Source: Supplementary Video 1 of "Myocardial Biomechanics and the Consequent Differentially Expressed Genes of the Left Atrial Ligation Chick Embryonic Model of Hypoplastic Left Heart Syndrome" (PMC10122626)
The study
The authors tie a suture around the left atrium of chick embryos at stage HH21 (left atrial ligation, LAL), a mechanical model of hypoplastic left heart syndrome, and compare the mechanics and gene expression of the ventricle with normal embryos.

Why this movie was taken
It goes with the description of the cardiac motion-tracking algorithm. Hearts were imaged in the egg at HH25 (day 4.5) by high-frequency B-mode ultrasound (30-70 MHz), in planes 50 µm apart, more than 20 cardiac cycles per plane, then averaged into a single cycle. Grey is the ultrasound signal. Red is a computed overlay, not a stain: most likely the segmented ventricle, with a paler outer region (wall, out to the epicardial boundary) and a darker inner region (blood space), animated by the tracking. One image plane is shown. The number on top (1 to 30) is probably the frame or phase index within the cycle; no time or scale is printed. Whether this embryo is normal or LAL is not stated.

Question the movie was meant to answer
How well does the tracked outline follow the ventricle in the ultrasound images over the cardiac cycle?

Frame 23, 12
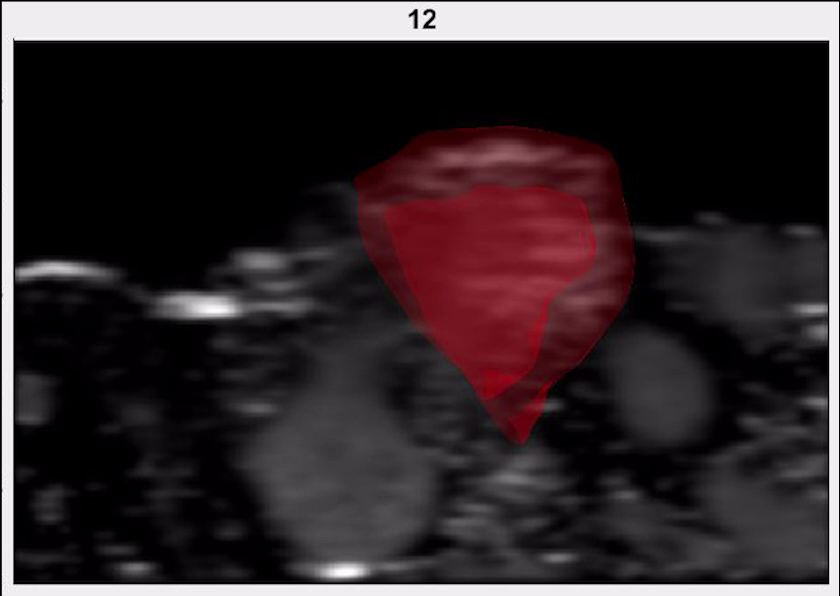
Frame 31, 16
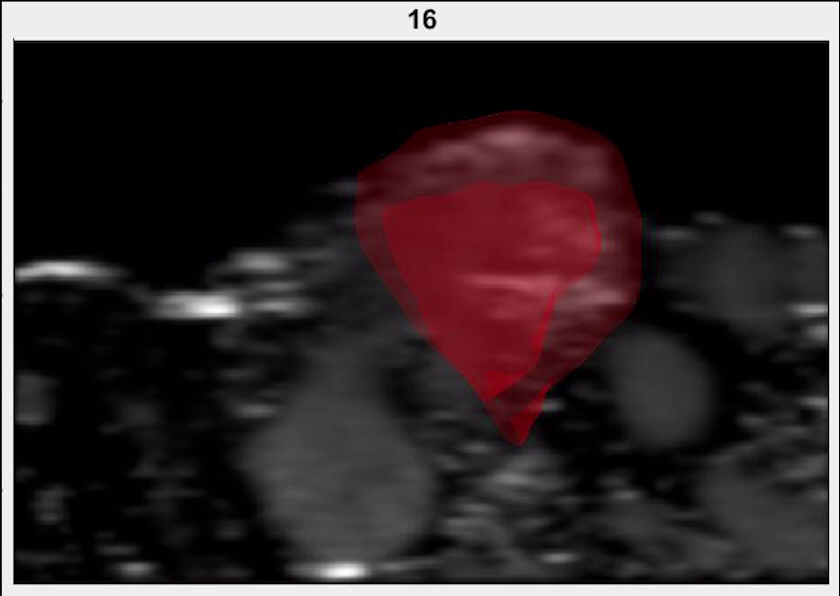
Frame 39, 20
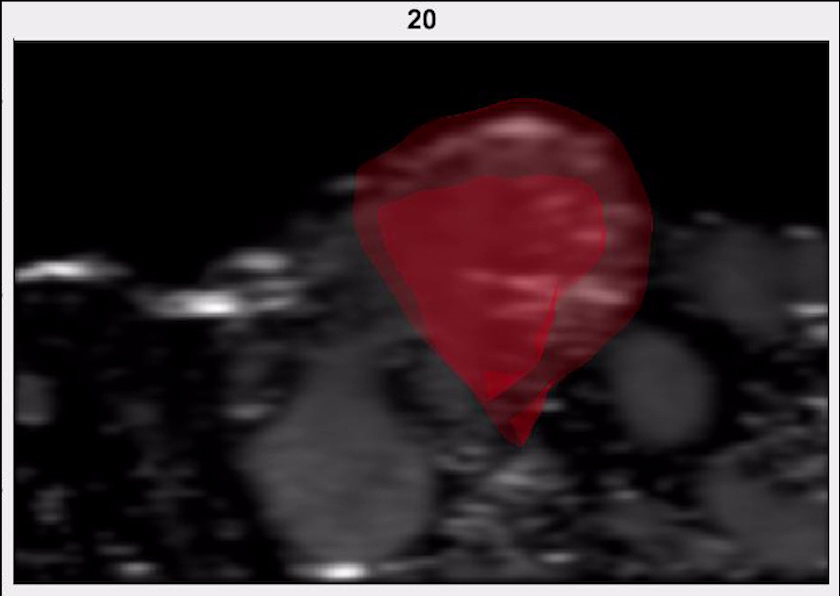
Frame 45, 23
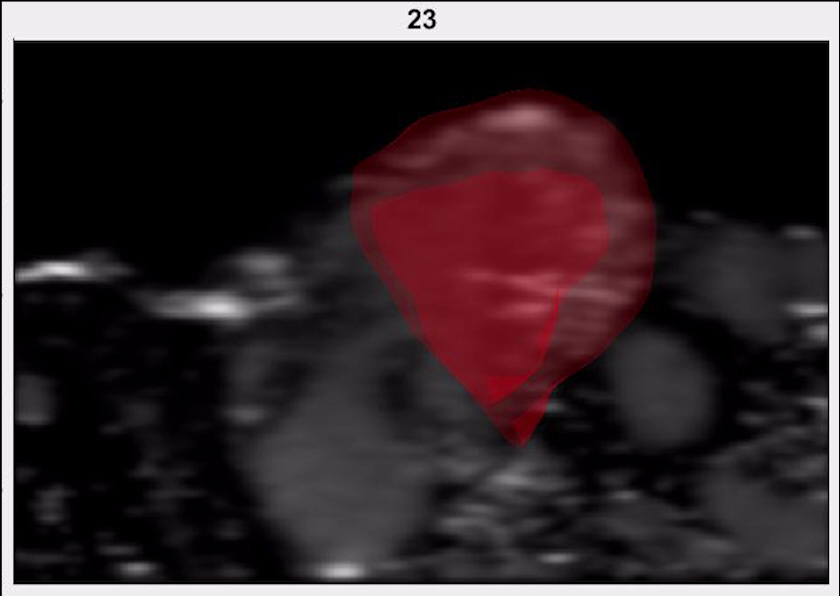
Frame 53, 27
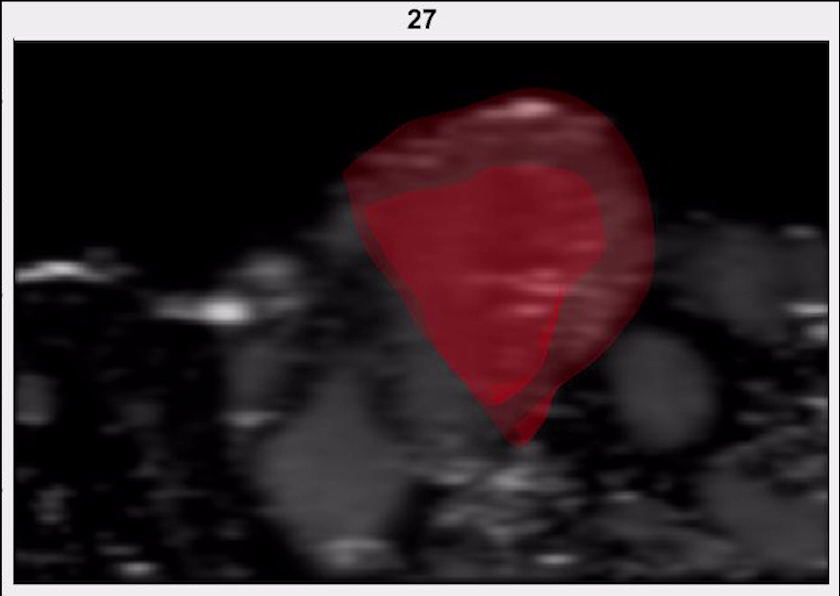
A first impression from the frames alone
A smooth grey bridge links atrium and ventricle through filling, beside a dark crescent, well before the atrium narrows. Seen: from about clock 11-12 a smooth grey band with atrium-like texture extends from the top of the probable atrium toward the ventricle's straight margin. It curves around an echo-poor crescent and persists while the atrium stays wide. During early contraction (clocks 1-6) speckle occupies this area and the atrial top is tapered. Established: nucleated red cells give a smooth grey echo, and gelatinous cushions can be echo-poor. Inference: the band may be the open atrioventricular canal and the crescent a cushion. Blood would then be continuous with the ventricle for roughly ten clock steps before atrial contraction, so the atrium would act first as a conduit and the straight margin would lie near the real inlet. The notes described haze but not a lasting channel.

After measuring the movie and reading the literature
Heart inlet opens before the atrium squeezes
In one ultrasound plane of one chick embryo heart whose left atrium had been tied, a smooth grey channel joins atrium to ventricle while the ventricle widens, and most of that widening comes before the atrium clearly narrows; blood flow itself was not measured.

Flow, neighbouring planes and a control embryo could not be tested, so this is a statement about one plane of one embryo.

In the embryonic heart one atrioventricular canal, lined by soft cushions, joins atrium and ventricle. It should be shut while the ventricle contracts and open while it fills. The first reader saw a smooth grey bridge and guessed it was this canal.

The bridge is real. Its centre rises from grey 8 to about 37 by clock 12, peaks at 40 and returns to 9, while vessel, atrial centre and background stay steady. It is above 80% of maximum in 15 of 30 phases, clocks 11-25. Six of six points along it rise in order from the atrial end (clock 4.6) to the ventricular end (11.6) and fall in the same order (24.9 to 29.3). It becomes as smooth as blood, although one tissue point does too. Three upward control lines also brighten, so the change is wider than the band. Back-tracking shows only 10 pixels of in-plane movement while half its brightness is lost; sliding across planes remains possible.

The timing mostly fits an inlet. The ventricle overlay is smallest at clocks 5-7 and largest at 25. Atrial width, by three edge levels, is flat to clock 20 and only 4-10% of its narrowing is done at clock 21, when the ventricle section has made 72% of its gain; at clock 22 the figures are 9-15% and 80%. Against this, the ventricular end of the bridge is still half bright at 29.3, during contraction. I infer an open canal (about 80%) and early conduit filling (about 70%). A section is not a volume, and the overlay is smoothed in time.

The dark crescent is strongest while the bridge is present and vanishes at clocks 25-27. Cushion, groove fluid or wall would look alike.

Fig. 2 appears to show this sequence upside down and names the embryo LAL. The grey extension is visible, unlabelled. The other figures show no canal timing. The other two movies are stress models.

Early filling is known. Doppler at HH21 shows a relaxation peak before the atrial one; ligation raises the first and lowers the second. At HH25 the same group reports through-flow increased by ligation, but late in diastole, and no E/A division in normal hearts. What remains is a modest, single-embryo hint of an early conduit phase at HH25.

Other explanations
1. Sliding of atrial roof or canal into the plane instead of opening (about 15-20% as sole cause; likely contributes). For: one plane only; upward lines brighten too; ordered onset along the band would also fit a structure moving through. Against: tracking back from clock 13 to 6 moves the spot 10 px while grey falls 38 to 20. Optical flow cannot see through-plane motion, so this stays open.
2. Smooth cushion or wall rather than blood (about 10%). For: tissue smooth late in the cycle, band dimmer than atrium. Against: continuous with the atrium, timing follows filling.
3. Display, gain or splice artefact (<2%). Against: steady controls, smooth steps.
4. Cycle averaging blurs onset and end by about 1-2 steps; it cannot create 15 of 30 phases above 80%.
5. Crescent as pericardial fluid in the AV groove or as canal wall (about 50% together). A similar dark patch flanks the other side of the neck, and its loss at clocks 25-27 fits any of these.

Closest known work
Nearest: PMC7979615 (opened in passages). AV-canal Doppler at HH21 shows two peaks, ventricular relaxation then atrial contraction; after LAL the first is higher and the second lower. Same: early filling exists and LAL favours it. Left as new: a B-mode view of the link at HH25, 1 embryo, without velocity.
PMC8298253 (opened in passages): HH25 LAL, 4D ultrasound. Same: blood passes to the ventricle without atrial pumping, more so after LAL (atrial/ventricular stroke volume 0.87 to 0.42). Differs: through-flow is placed in late diastole after atrial contraction stops; in this plane the atrium is smallest at clock 27, after ventricular maximum at 25.
PMC6889516 (opened in passages): normal HH25. No E/A division and atrial contraction in synchrony with ventricular relaxation, though atria stay relaxed for a period before contracting. Differs: phases look separated here.
PMC9047544 (opened in passages): right atrial ligation; no matching timing seen.
Kowalski 2014 and Butcher 2007 were seen only as references, not opened.

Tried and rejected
1. Unconstrained bottleneck connectivity was nearly constant because paths ran through bright tissue, and its left-pocket control varied: did not support opening; replaced by the fixed line and rotated lines, where 5 of 8 directions brightened.
2. Fixed-threshold atrial areas leaked and gave narrowing onsets from clock 16 to 25; replaced by relative edge levels. There only 4-8 of 17 rows had both edges found in all phases.
3. Grey inside the overlay after removing red is approximate; pictures only.
4. Posterior reflector position picked the image edge; uninformative.
5. A fixed crescent box mixed tissue and dark area; replaced by dark-area counts.
6. Earlier statement that opening begins 1-4 steps after smallest overlay area holds for the mid-band only; the ventricular end opens at 11.6.

